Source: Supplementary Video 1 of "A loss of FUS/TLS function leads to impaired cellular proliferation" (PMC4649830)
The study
The authors lower FUS levels by RNA interference in cultured cells, including mouse motor neuron-like NSC-34 cells (neuroblastoma × spinal cord hybrid) carrying inducible shRNA, and examine how the cells respond.

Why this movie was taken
It follows a single population of cells over days. This is the control: a stable NSC-34 line induced to express a scrambled shRNA (shSC) that does not target FUS. A companion movie shows cells expressing an shRNA against FUS. Cells were plated on glass coverslips, induced, and mounted in chambers 24 h later for filming at 37 °C. Single panel, phase contrast, 10X objective, no fluorescent marker. Images were acquired every 3 min; filming is stated to run for 3 days, about 24 to 96 h after induction. The file may not keep every acquired image, so the interval between its distinct frames is uncertain. The clock at the top left is partly cut off. No scale bar is visible.

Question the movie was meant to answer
What happens to control cells over these days, in division, number, shape and survival?

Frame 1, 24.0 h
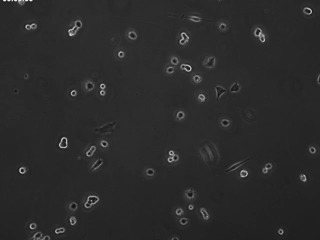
NSC-34 cells are mouse hybrids that join the endless division of a neuroblastoma to some traits of spinal motor neurons: they cycle in serum, grip the substrate rather weakly and can put out neurites. Here they express a scrambled shRNA, which should occupy the RNA interference machinery while leaving FUS mRNA alone, so FUS should remain available for its known roles in transcription, splicing and DNA repair. These cells therefore set the baseline for division, survival and shape against which FUS loss will be judged.

A day after induction, the population is sparse, roughly 70 cells singly or in small groups, with most of the glass unoccupied. Most cells are rounded and thick, giving bright phase rims, so they are weakly spread. A minority have flattened onto the glass as dark polygons or spindles, and one near the top extends long, thin processes from opposite ends, showing that adhesion and neurite-like outgrowth are possible here. Rounding alone cannot identify mitosis, since recently mounted, loosely attached or dying cells also round up. The touching pairs could be recent daughters or cells that simply stuck together; the smallest bright spheres may be small daughters or shrunken, dying cells. Following their fates will separate these possibilities.

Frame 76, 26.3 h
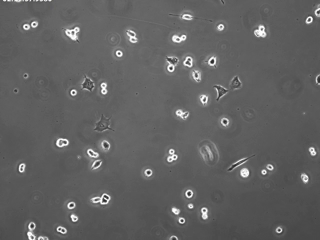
Control cells are completing division within two and a half hours of filming, so expressing the scrambled shRNA does not block mitosis. The clearest case lies near the top left of centre: a round cell flattened into a polygon, rounded up by about 25.2 h, became a doublet by 25.9 h, and its two daughters are now elongating. A cell near the centre likewise spread, stayed round for about an hour and is now a pair. Such rounding probably reflects loosened adhesions and a stiffened actomyosin cortex making room for the spindle, with daughters re-adhering after cytokinesis.

Other cells change shape without dividing. The rounded cell left of centre spread into a spiky polygon, whereas a polygonal cell in the upper cluster drew in its edges by 26.3 h, perhaps towards mitosis. Rounded and spread are therefore interchangeable states here. Illumination rose late, so brighter rims alone do not indicate rounding. I see no unambiguous death.

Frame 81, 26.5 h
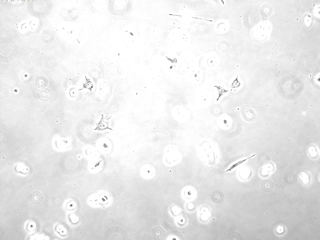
The control population shows no detectable biological change over these roughly ten minutes. The image is overexposed, so the apparent loss of many cell bodies is saturation and should not be read as lysis or detachment. The cells that can still be followed are the flat, dark ones. The two spiky polygons left of centre, the neighbouring pair right of centre and the spindle cell all keep their corners and positions, and the bipolar cell's two processes still reach the same points. Their adhesions and the cytoskeleton supporting these extensions therefore seem stable on this timescale, with no sudden retraction.

Rounded cells cannot be judged: their bright rims merge with the background, hiding any furrow, blebbing or re-spreading, so mitosis and death cannot be scored here. If the lamp itself brightened, light stress is possible, but a camera exposure change would look the same; later behaviour of these cells may help show whether they were harmed.

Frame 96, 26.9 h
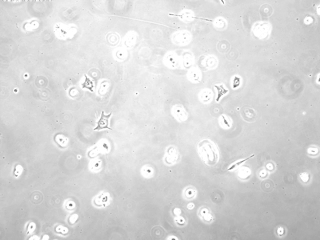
The control cells came through the overexposed period intact, and no new division can be claimed. As exposure falls, rounded bodies reappear throughout the upper half of the field, so their apparent loss was saturation and not lysis or detachment. To the right of the dark spindle cell, what looked like one lumpy body resolves into two small, similar spheres. These two cells were already separate before the bright spell, so glare had merged their outlines and this was not cytokinesis. One of them, angular at 25–26 h, is now round, probably because its adhesions have let go.

Adhesion is shifting both ways elsewhere. Below the flat pair right of centre, a round cell has a more drawn-out dark interior, suggesting that it is starting to elongate. The upper cell of that pair has pulled in its pointed tip and become compact, perhaps towards rounding. The bipolar cell keeps both processes. There is no clear blebbing or fragmentation, so no acute light damage is evident, though delayed stress remains possible.

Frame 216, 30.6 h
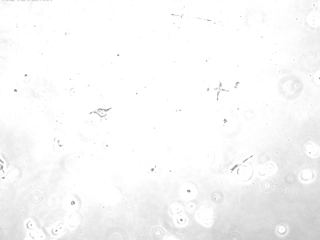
The control population keeps cycling and reshaping, and one cell probably dies. Just left of the star-shaped cell right of centre, a round cell became a doublet between 28.2 and 28.8 h, which fits cytokinesis. The upper partner of that flat cell, compact at 26.9 h, rounded up by 30.0 h, possibly entering mitosis, though simple detachment would look the same. The two small spheres to the right of the spindle cell stay mostly round, one becoming angular only briefly near 28.5 h, so rounded cells here can go for hours without spreading firmly.

The large polygon left of centre stays flat but swaps its arms, growing one sideways while shortening others, probably through local actin protrusion and adhesion turnover. Its upper neighbour instead drew in its corners.

Beside the spindle, a lumpy cell turned into a large, pale, thin-edged sphere by 28.8 h, suggesting swelling and dilution of its contents, as in lytic death; a giant membrane blister is an alternative. Saturation now hides most round cells, so their absence is not loss.

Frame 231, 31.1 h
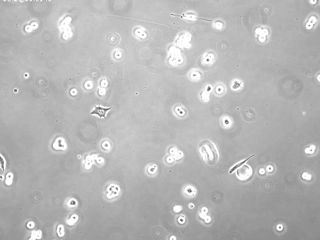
The star-shaped control cell right of centre abandoned its spread form within about twenty minutes. It still had its arms at 30.8 h, then its body contracted quickly into a thick sphere. Short remnants lingered briefly where the arm tips had been, and by 31.1 h these too were gone. The body thus appears to have pulled in before its outermost attachments let go, probably through cortical actomyosin contraction and adhesion disassembly. Entry into mitosis would explain this, as would simple retraction; a furrow would decide. The sphere is smooth, without blebs, so nothing points to apoptosis.

The polygon left of centre stays adherent, so there was no general loss of adhesion. The tight central pair pivots back and forth as a unit, showing weak anchorage to the glass but firm contact between its cells. Beside the spindle, the pale sphere keeps its size without bursting, so lytic swelling remains probable but unproven. The round cells hidden at 30.6 h are still present.

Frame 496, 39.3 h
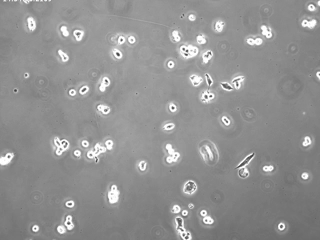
The control cells go through a run of complete divisions. The star-shaped cell stayed a single sphere until about 31.5 h, was a doublet by 31.7 h, and by 32.1 h had given two spiky daughters, so its rounding was mitotic. Its arm tips had stayed in place as the body contracted, as retraction-fibre tips do in other mitotic cells [PMC10165398]. The large polygon was round by 31.5 h, cleaved by 32.1 h, and both daughters were flat by 32.5 h. The star cell's upper partner had re-spread without dividing by 31.7 h, but rounded again at 37.6 h and split by 38.4 h. Each of the three stayed round for about 40–50 minutes, plausible for mitosis.

Spreading does not last. The polygon's daughters retracted into a rounded pair by 37.9 h, too soon for another expected mitosis, so weak adhesion is likelier. The central sisters born near 26 h had parted by about 34 h. The bipolar cell withdrew both processes by 33.3 h, leaving granular remnants, so this outgrowth was reversible. Near the bottom, a round cell broadened from about 34 h into a wide, dim, speckled body.

Beside the spindle, the pale sphere collapsed by 33.3 h into a smaller, granular body, as expected if a swollen cell lost membrane integrity; a deflating blister remains possible. There is no widespread death.

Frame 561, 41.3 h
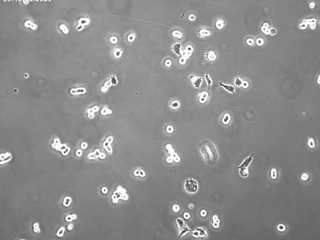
The control cells are moving and re-sorting more than they are dividing. A small lobed group on the left travels several cell lengths, passing a stationary pair and ending beside another group by 41.3 h. Its neighbours stay put, so the medium did not sweep everything along; weak adhesion probably lets it crawl, though passive rolling is possible. Meanwhile two separate round cells join into one capsule-shaped pair. Doublets therefore also arise by contact, and a pair alone is poor evidence of division.

Spreading has partly recovered. A flat polygon emerges from the upper central cluster, the cells at the bottom extend pointed arms, and a cell near the spindle-like pair lengthens a tail.

One of the parted central sisters, spindle-shaped at 39.3 h, rounded by 39.6 h and remains single 1.7 h later. The divisions seen earlier took less than an hour from rounding, so this favours retraction over normal mitosis. To its left and lower, a lobed cell becomes a clear doublet, possibly dividing. The collapsed granular body persists against its spindle neighbour; I see no new death.

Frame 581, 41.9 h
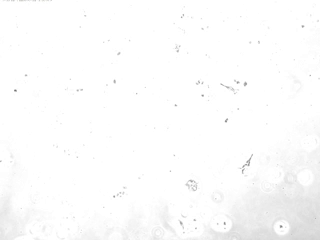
The control cells spend these 35 minutes pivoting, retracting and re-spreading, with no clear division or death. A lobed group left of centre compacts and then draws out pointed ends by 41.7 h, while the polygon in the upper cluster lengthens, probably through local actin protrusion onto new adhesions. Nearer the centre, an irregular cell rounds smoothly, which could be retraction or early mitosis.

Below the flat central cells, a pair swings from upright to oblique within minutes, its members still in contact, again showing weak anchorage. A doublet further down shortens into a nearly single outline; one cell turning above the other is likelier than fusion.

After 41.7 h, saturation hides most bodies, so their disappearance is not lysis. The tailed spindle cell, the process of the cell beside the granular body, and the broad speckled cell stay in place, showing no sudden detachment there; the hidden cells' fates must wait.

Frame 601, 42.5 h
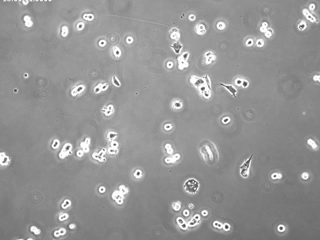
The control cells again came through the saturated period intact: rounded bodies reappear across the field by 42.0 h, so the hidden cells had neither lysed nor detached en masse. Since this also happened at 26.9 h, and reshaping continues, I see no sign of acute light damage.

Some cells are now re-spreading. At the top of a column of round cells left of centre, one turns into a dark triangle between 42.2 and 42.4 h, and a pointed cell emerges below the upper polygon at about the same time. Such rapid flattening probably combines actin protrusion with new adhesions, although falling exposure also makes dark interiors clearer. Just above that column, a lumpy body resolves into lobes with small projections; regrouping or re-extension is likelier than apoptotic blebbing, but I cannot exclude the latter.

The pair beside the spindle cell looks more clearly divided, but both dark centres were already present at 41.9 h, so this is not evidence of a new division. The spindle and the broad speckled cell keep their places, and no death is clear.

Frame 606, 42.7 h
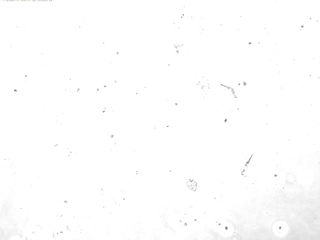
The control population shows no detectable biological change over these roughly ten minutes, because saturation again hides most cell bodies; their disappearance should not be read as lysis or detachment. The structures that remain dark mark the same cells in the same places. The spindle cell keeps both ends, the cell beside the pale oval structure keeps its long tapered process, and the broad speckled cell has neither broken up nor moved, so these attachments hold with no sudden retraction.

Small dark cores also persist where many rounded cells sat, including the isolated cell and the pair near the lower right, so at least these cells have not been swept away. The newly spread triangle left of centre and the upper polygon keep dark material in place, but their edges are lost, so I cannot tell whether they are still spreading. Mitosis, blebbing and early death cannot be scored here.

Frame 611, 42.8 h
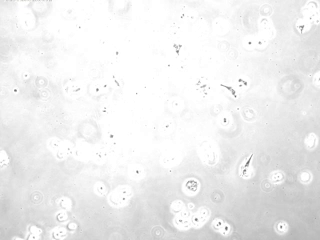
The control population shows no clear biological change over these few minutes. As exposure falls, rounded bodies reappear in the lower and right-hand parts of the field, so these hidden cells had neither lysed nor been swept away. The isolated cell near the lower right and the neighbouring pair have smooth, complete rims around the dark cores tracked earlier, without clear blebbing or fragmentation, so their membranes are probably intact.

The tailed cell keeps its tapered process. The thick, rounded outline at its base is mainly the granular remnant of its collapsed neighbour, which the cell now overlaps, so it says little about how well the living cell itself is spread. To its right, a cell that showed a single dark core now shows at least two within one outline; returning contrast explains this better than a division. The broad speckled cell also persists unchanged. Cells in the upper left and centre remain too saturated to judge whether the newly spread triangle is still flattening.

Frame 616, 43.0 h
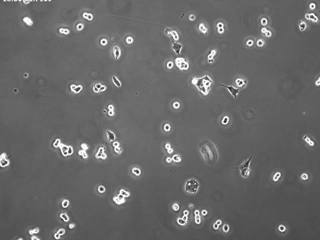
The control cells come through this further saturated spell intact. Rounded and spread cells reappear across the whole field, again with no sign of acute light damage, and a crude count of about 115 bodies against some 70 at 24 h suggests net growth. Division was going on while glare hid it: in the upper right, an isolated cell that was one round body at 42.5 h is a tight doublet as it reappears.

Several cells are flattening. The triangle left of centre, unreadable before, lengthens into a leaf shape, and the tailed cell shows a broad, spiked base, though much of that breadth is the granular remnant it overlaps. The central cluster draws its irregular arms into a triangle with taut edges, probably actomyosin tension between corner adhesions, while rounder cells sit within or on top of it.

Weakly anchored cells regroup instead: near the bottom, a short chain becomes an upright file beside a single cell, and a pointed group left of centre compacts into lobes. A pair in the left column looks more clearly divided, but turning explains that as well as cytokinesis. I see no clear death, and the broad speckled cell persists.

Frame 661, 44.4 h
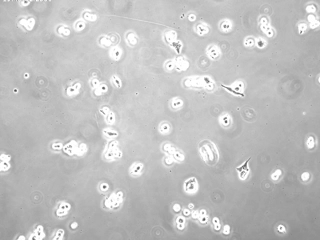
The control population is still dividing 20 h into filming. Near the centre, a round cell with no neighbour close enough to join it elongates by 43.7 h, bends, and is a clear doublet by 44.1 h. This sequence fits anaphase stretching followed by actomyosin-ring cleavage, although the chromosomes are not visible. The cell is one of the central sisters born at about 26.3 h, so its full cycle took about 17.5 h. Two single round cells in the upper left also become doublets, by 43.2 and 43.6 h, and remain paired, so they probably divided too.

Spreading is again reversible. The new doublet at the upper right re-spreads into a polygonal pair by 43.4 h, sends out spiky arms, then rounds again by 44.2 h. The taut central cluster loses its triangular form and rearranges into a file by 43.9 h, probably as corner adhesions fail and cortical tension pulls it in.

The broad speckled cell, stable until 44.2 h, looks angular and brighter with fewer visible granules in the last frame. It may be contracting or reshaping, but near-saturation prevents scoring this as death or recovery.

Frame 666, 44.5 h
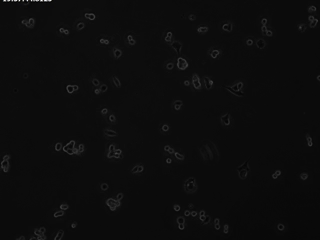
The control population shows no convincing biological change over these few minutes. The sharp darkening affects cells and bare glass together, so it is not lysis, and the lower exposure exposes outlines that saturation had merged. Most round bodies keep smooth, closed rims, arguing against widespread blebbing, though early death could escape notice.

The capsule-like mass right of centre resolves into a small round cell, a lobed body that is probably two or more cells, and a narrow flattened cell. These cells were therefore probably close neighbours rather than one sheet, and their apparent separation is not division. The doublet just below consists of a compact round cell against a fainter, flatter partner, so touching cells can differ in spreading.

The tailed cell and upper polygon remain anchored. The broad speckled cell keeps about the same width and still holds bright granules, so its angular, brighter look at 44.4 h was probably saturation, not contraction.

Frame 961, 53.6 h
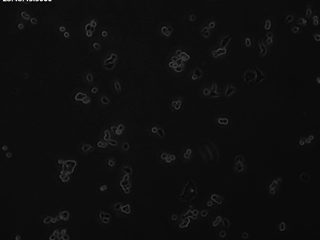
The control cells keep dividing, and one more probably dies. Near the centre, the second sister from the 26.3 h division stays single until about 50.2 h and is a doublet by 50.6 h, so its cycle took about 24 h, some six hours longer than its sister's. It had been round for more than ten hours, so rounding here does not mark mitosis. By 53.6 h one of its daughters is flat and one round. Up and to the right, a flat cell rounds, partly re-spreads, lengthens by 52.1 h and is a doublet at 53.6 h; its first rounding was a reversible retraction.

The broad speckled cell contracts within about 20 minutes, by 46.3 h, into a compact body that changes shape for three hours, then spreads into a broad polygon by 50.0 h. If it is the same cell, as its fixed position suggests, it is alive, and its granules did not signal death. In contrast, the isolated cell near the lower right turns lumpy, bulges at 46.8–47.1 h and is an immobile, thin-rimmed shell by 48.0 h, suggesting blebbing followed by lysis.

The tailed cell rounds up by 48.5 h beside the granular remnant, then becomes lobed. The upper central cells gather into a grape-like cluster between 52.1 and 53.6 h, probably because they hold each other better than the glass.

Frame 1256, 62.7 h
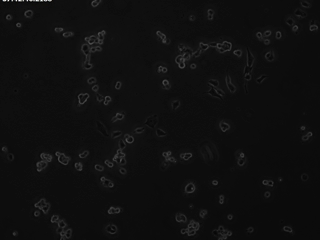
The control cells now interact mainly through groups that form and break up, while some flat cells extend further. The clump left of centre splits into two by 58.2 h, lines up as one file at 59.7 h and is in several pieces by 62.7 h. Its cell contacts are therefore firm enough to gather cells but readily exchanged. Higher up, a chain of cells links the central grape-like cluster to its neighbour by 62.7 h. The flat cells at the upper right lengthen into long bipolar spindles, especially from 59.7 h, probably as protrusions are stabilised by adhesions and microtubules. The lagging round sister near the centre flattens by 55.1 h, confirming delayed re-adhesion.

Division continues: two isolated round neighbours at the upper left become four cells between 56.4 and 57.6 h, so both probably divided almost together. The large polygon shrinks at 61.2 h and rounds by 62.0 h, through retraction or mitotic entry.

Two more cells probably die. In the lower right, a smooth doublet breaks into bright lobes at 58.0–58.3 h and leaves one small, bright sphere, as in apoptotic blebbing. Below the grape-like cluster, a lumpy body at 58–59 h gives way to a faint, swollen ring, suggesting lysis; the cell attached to it divides at about 61.7 h. The earlier faded sphere stays inert.

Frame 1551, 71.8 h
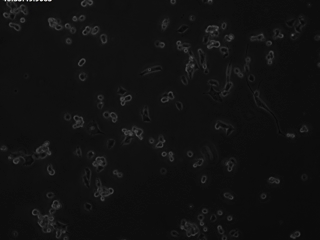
One flat control cell builds a long, neurite-like process, the clearest outgrowth of the film so far. In the spindle group at the upper right, a cell has three arms by 67.2 h. Its arm towards open glass advances steadily while the body becomes essentially bipolar by 70.3 h, and the tip stops close to a lone round cell several cell lengths away. One arm probably won out as microtubules stabilised it and others retracted. The round cell, single until 71.4 h, is a doublet by 71.6 h beside the tip, so it probably divided there. This shows a motor neuron-like trait, but not differentiation.

Other cells reshape without committing: the dark leaf-shaped cell left of centre becomes a four-pointed star by 68.0 h, then a triangle, and at 71.8 h a round body sits over it.

Division probably continues elsewhere too. An isolated round cell below the left-central groups stays single until 69.6 h, then is a doublet by 70.0 h that loosens slightly. The field is more crowded, but a group also enters at the upper-left edge, so the gain is not all proliferation. Clumps keep fusing and splitting, and I see no clear new death.

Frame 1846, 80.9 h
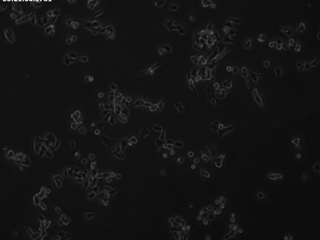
The control population is still growing, and its clumps are starting to flatten. Left of centre, a compact clump repeatedly changes outline, then between 79.4 and 80.9 h opens into a rosette of dark, elongated cells still in contact. The groups above and below it flatten too, so adhesion to the glass is probably gaining on cortical tension, perhaps helped by matrix the cells have laid down. Earlier spreading reversed, so this may as well.

The field is clearly more crowded. Cells still enter at the edges, but an isolated capsule-shaped doublet at the upper left becomes lobed by 74.8 h and, by 79.0 h, a few spreading cells with a round one beside them. No joining neighbour was seen, so proliferation probably contributes.

The long process persists for about eight hours after the neighbouring pair at its tip has moved off by 73 h. It shortens slightly and ends in a forked tip on open glass, so substrate adhesion can hold it without that neighbour. I see no widespread death.

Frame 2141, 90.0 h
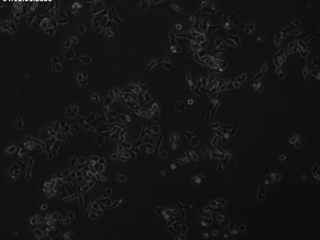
The control cells hold and extend their spreading, so the flattening seen at 80.9 h was not another brief swing. The rosette left of centre opens by 82.4 h and loosens, and by 87.0 h its angular cells are joining neighbouring groups in a broad band. The upper grape-like cluster flattens from about 85 h. Adhesion now probably outweighs cortical tension in most groups, aided by crowding and secreted matrix, though one compact clump remains at the lower left. The patches are fuller, which fits continued proliferation, but migration contributes and few divisions can be followed inside the patches. In the looser upper-right group, a single round cell at 88.0–88.5 h is a doublet by 89.0 h, so it probably divided.

The long-process cell behaves oppositely. It shortens into a thick body still trailing a thin remnant at 82.4 h, and is round by 83.5–84.0 h, so this outgrowth was reversible too. It then shifts towards its neighbours from about 86.5 h and by 88.5 h is a bright, lumpy body beside a spindle cell. Blebbing death is possible, but disordered division or overlapping cells could explain it. There is no widespread death.

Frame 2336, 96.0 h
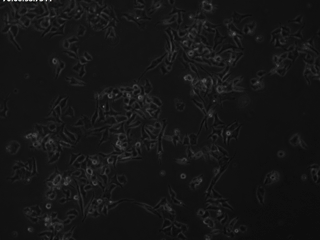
The control cells end the film still spreading, connecting and dividing. At the bottom, a process from the lower-left patch and spindle cells from the neighbouring group extend towards each other, make apparent contact between 94 and 95 h and form a long, arched bridge by 96 h. Tension between adhesive anchors probably keeps it taut, though phase contrast cannot show whether the cells have formed junctions. The bipolar cell between the central patches also keeps its span, so some extensions now last for hours.

Three cells probably divide in view. An isolated round cell beside the central groups is a doublet by 90.5 h, and by 91 h one daughter has flattened while the other stays bright. The flat neighbour of the bipolar cell rounds at 92.3 h, is a doublet by 93.3 h and re-spreads by 93.8 h. A flat cell beside the star-shaped cells rounds at 92.6 h, is a doublet by 94.1 h and re-spreads. In contrast, the sphere over the star-shaped cells stays round for six hours, too long for ordinary mitosis.

The bright, lumpy body remains unresolved. Overall, control cells multiplied and spread, covering more than a third of the field by the end, with only scattered probable deaths; immigration prevents measuring proliferation from crowding alone.

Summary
NSC-34 cells combine neuroblastoma-like cycling with some neuron-like outgrowth, and here weak adhesion competes with cortical tension to set cell shape. At 24 h, about 70 mostly rounded cells lay sparsely on the glass. Complete divisions were visible from 26 h and recurred through the film: flat cells rounded for about 40–50 minutes, cleaved and re-spread, as the star-shaped cell and the large polygon did at 31–32.5 h. Rounding was also often reversible retraction, and some cells stayed round for ten hours before dividing. Doublets also formed by contact. A crude count reached about 115 by 43 h.

From about 53 h, cells gathered into clumps that repeatedly merged and split. One cell extended a long process by about 70 h, but withdrew it by 84 h. From about 81 h, clumps flattened into connected patches, and by 96 h most cells were angular or spindle-shaped, some linked by a long bridge. Adhesion had probably overtaken cortical tension, perhaps helped by crowding and secreted matrix. Deaths were few and scattered.

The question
The movie largely answers this. Control cells became far more numerous and shifted from mainly rounded to mainly spread, connected shapes, chiefly after about 81 h. The area they covered rose from roughly 6% at 24 h to 12% at 54 h, 23% at 81 h and 35% at 96 h, although spreading and immigration contribute as well as division. Division is well supported, best by isolated cells at 31.5–32.1 h and 43.7–44.1 h, though chromosomes are not visible. Survival looks good overall, with probable deaths at 28–33 h, near 47–48 h and twice near 58–59 h. Saturated frames such as 42.7 h hide cells without removing them. Clumping prevents measuring division or death rates. This film alone cannot show what FUS does. In the companion FUS-knockdown movie, covered area measured the same way peaks near 80 h and then falls by about a third, so the continued late increase is a control feature worth comparing.

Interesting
First, a lasting shift to spreading coincided with crowding. Undifferentiated NSC-34 cells in serum were reported still round after seven days elsewhere [PMC7409148], so this shift is not inevitable. Secreted matrix or cell contacts might stabilise adhesion; substrate, recovery from plating or time since induction could also explain it. I am confident of the shift, not its cause. Vary plating density and induction time, or plate fresh cells on matrix left by dense cultures or on laminin.

Second, the long process stayed out for about nine hours after the pair at its tip had moved off, then retracted. Outgrowth may be maintained by substrate adhesion without commitment to differentiation. I am fairly confident of its reversibility, though this is one cell. Image labelled tubulin and adhesions alongside differentiation markers, and perturb each support.

Third, two sisters born together at about 26.3 h divided at about 43.8 and 50.4 h, so cycle length differed by some six hours within one lineage. The later one had been round for over ten hours before dividing, so shape is a poor guide to cycle stage or health here. I am confident of both divisions, but this is one pair. Track many lineages with a nuclear and cell-cycle reporter, together with caspase and membrane-permeability dyes.

